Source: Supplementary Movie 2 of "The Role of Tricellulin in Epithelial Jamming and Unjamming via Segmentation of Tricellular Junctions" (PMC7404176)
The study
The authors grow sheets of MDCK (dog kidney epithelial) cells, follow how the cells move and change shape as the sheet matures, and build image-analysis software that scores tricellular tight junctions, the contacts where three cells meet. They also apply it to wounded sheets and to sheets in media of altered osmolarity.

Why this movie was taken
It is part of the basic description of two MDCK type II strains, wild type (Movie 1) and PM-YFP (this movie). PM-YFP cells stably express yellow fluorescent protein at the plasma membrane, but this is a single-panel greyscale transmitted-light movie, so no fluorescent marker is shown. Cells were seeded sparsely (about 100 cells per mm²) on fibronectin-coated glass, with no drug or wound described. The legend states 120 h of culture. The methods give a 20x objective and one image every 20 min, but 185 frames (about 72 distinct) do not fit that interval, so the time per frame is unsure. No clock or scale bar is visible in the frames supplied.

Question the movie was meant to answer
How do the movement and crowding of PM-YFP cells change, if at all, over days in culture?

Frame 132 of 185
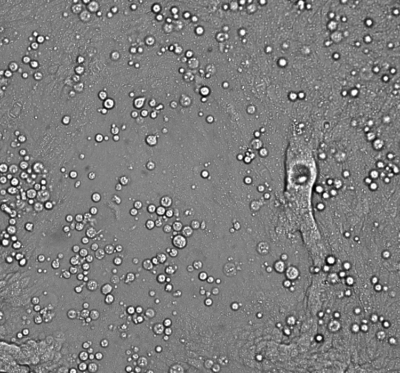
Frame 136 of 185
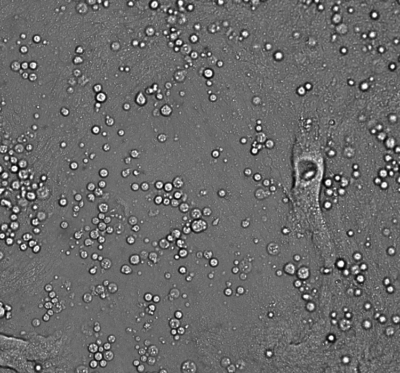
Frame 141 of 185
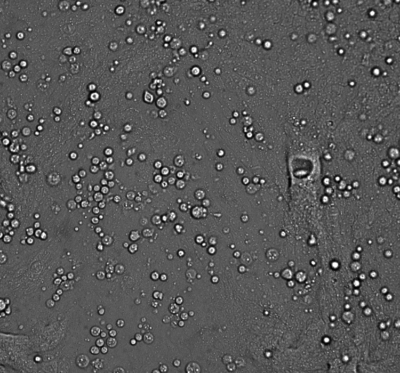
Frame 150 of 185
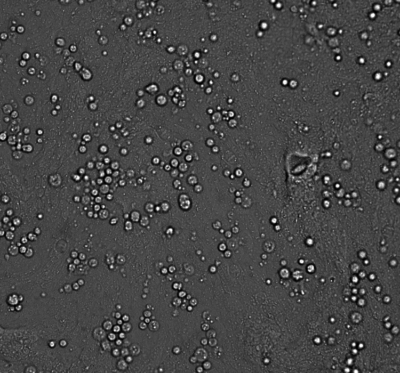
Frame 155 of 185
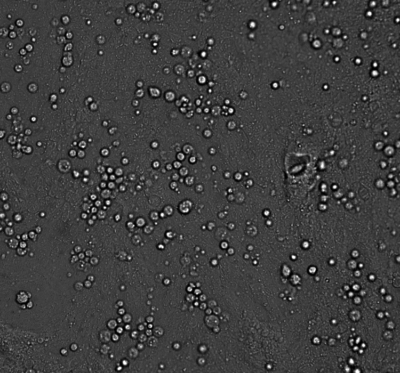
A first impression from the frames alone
A giant cell carries a deforming, low-contrast-filled compartment with a body that reorients inside it. Seen: the cell is far larger than its neighbours. It holds a sharply bounded dark compartment that goes from oval (132) to boxy (138-143) to triangular or slanted (148-155). A bright elongated body inside lengthens, swings crosswise and then tilts, while the outer cell hardly moves relative to nearby dead cells and its long process fades. Inference: a body that turns within a wall that stays in place fits cargo in a fluid vacuole, such as an engulfed dead neighbour or an entosis-like cell-in-cell, at least as well as a nucleolus in a turning nucleus. With dead cells all around, live MDCK cells clearing corpses is a testable idea. A polyploid or senescent cell with an odd nucleus remains possible.

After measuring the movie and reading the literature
Bright body tilts inside a large dark compartment
In one very large cell in an old, crowded sheet of dog kidney cells, a bright body tilts and lengthens inside a large dark compartment whose outline does not turn with it, which looks more like material in a fluid space than a nucleus, although no stain shows what it is.

The tests that would decide identity (DNA dye, membrane or LAMP1 label, a z-stack, a filmed entry) cannot be run on this movie. What follows is one cell, with one possible second example.

On day 5 an elongated cell far larger than its neighbours contains a sharply walled dark compartment with a bright elongated body. The first reader's description holds up. The compartment keeps an area of about 316-363 px2 while its outline goes from oval to boxy to pointed. The body lengthens from about 7 to 12 px and rocks between roughly 3 and 44 degrees, a tilt rather than a full swing.

The reader's refutation test was whether body and outline turn together. Over single frames they do not: at 137-138 the body turns about 25 degrees and at 151-152 about 16, with no wall shift, and artificial rotations were recovered exactly. Over longer gaps the result is weaker, with wall shifts of up to 6 degrees and poor matching across 15 frames. The test would also miss a smooth round nucleus turning inside still cytoplasm. Rigid turning of the boxy outline is therefore disfavoured, and a nucleolus moving on its own remains open.

Three things favour a fluid space. The interior is darker than the cell and bright-rimmed. Its estimated width, about 35 um, exceeds the stained nuclei in Figure 1. A day 6 ring holds an eccentric granular body resembling the dead cells outside. Against this, the day 6 ring stays round and its granules do not turn steadily; the day 5 body is smooth, lengthens and hugs the lower wall, so it could be a fold or highlight; and the small day 3 vacuoles in one cell are only a loose, low-contrast match. Sampled wild-type frames show no matching object.

I put a fluid space with trapped material at about 55% (vacuole 35, lumen 20), a giant nucleus at 20%, a wall fold at 15%. Engulfment of a dead neighbour is an inference within the first.

The paper uses this movie for velocity and jamming; nothing read mentions such cells, though Figure S1 and Figures 2, 4, 5 and 6 were not opened. The nearest known work is entosis in adherent A431 and MCF7 cells, with mitotic entosis and uptake of dead cells by normal human lines including kidney. No MDCK report surfaced in open titles and abstracts. If right, it is a known process in a new cell line, seen once or twice.

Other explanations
1) Giant/polyploid nucleus with a large nucleolus, about 20%. For: a single oval body in a very large cell. Against: about 35 um across versus roughly 10-15 um nuclei in Figure 1 (eye estimate); interior much darker than cytoplasm; body turns about 25 deg in one frame with a still outline. A nucleolus moving on its own, or a round nucleus turning unseen, is not excluded.
2) Fold or refractive highlight of the lower wall of an empty vacuole, about 15%. For: always 3-5 px below centre and roughly along the lower wall, slender, contrast changes. Against: dark outline all round it; tilts while the wall stays.
3) Intercellular lumen or micro-dome with shed material: about 20%, already counted inside the 55% above. For: MDCK make lumens and domes (established); WT day 6 has raised out-of-focus patches. Against: one large cell-like outline encloses it.
4) Decoding, drift or illumination artefact, under 5%: distinct frames, centred on the compartment, rotation control recovered.
Remainder about 5-10%: something else.

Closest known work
Nearest: PMC5624876 (opened by keyword): entosis in adherent A431 and MCF7 at 1.5-2%; inner cell in a large vacuole shrinks, deforms and is degraded over many hours or escapes. Same: adherent epithelial cells, body in a big vacuole, shape change over hours. Differs: human tumour lines with EM proof; reorientation did not come up in the passages read.
PMC5505699 (opened by keyword): mitotic entosis in adherent human epithelium with LAMP1/LC3 on vacuoles. Differs: Cdc42-depleted 16HBE.
PMC6695441 (opened by keyword): 21 normal tissue lines engulf necrotic cells, kidney-derived ones at 1.7-7%. Differs: human lines, added dead cells; MDCK did not come up.
PMC13547361 (opened by keyword): MDCK vacuolar apical compartments, micrometre-size. Differs: far smaller, no cell inside.
PMC7563411, PMC10907354: abstracts only, large entotic vacuole around inner cell.
Left as new, if the reading is right: one or two examples in untreated late MDCK culture, and the tilt of the body. No MDCK cell-in-cell report surfaced in 8 searches of open titles and abstracts.

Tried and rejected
Compartment long axis as rotation reference: outline near-round and the axis jumps; replaced by wall-pattern matching with a synthetic control, which is blind to a featureless round body and weak over long gaps. First day 6 tracker lost the ring at the stage jump in 172; reseeded. Same field on days 5 and 6? No match (0.076), but matching also fails within day 5 over long gaps (0.073), so undecided. Ordinary-nucleus control from days 1-2: nuclei too faint to profile. WT granular spheres and thick-rimmed ball look like floating or dying cells; not counted as repeats. Day 6 granule turning: small shifts of both signs, no steady rotation.

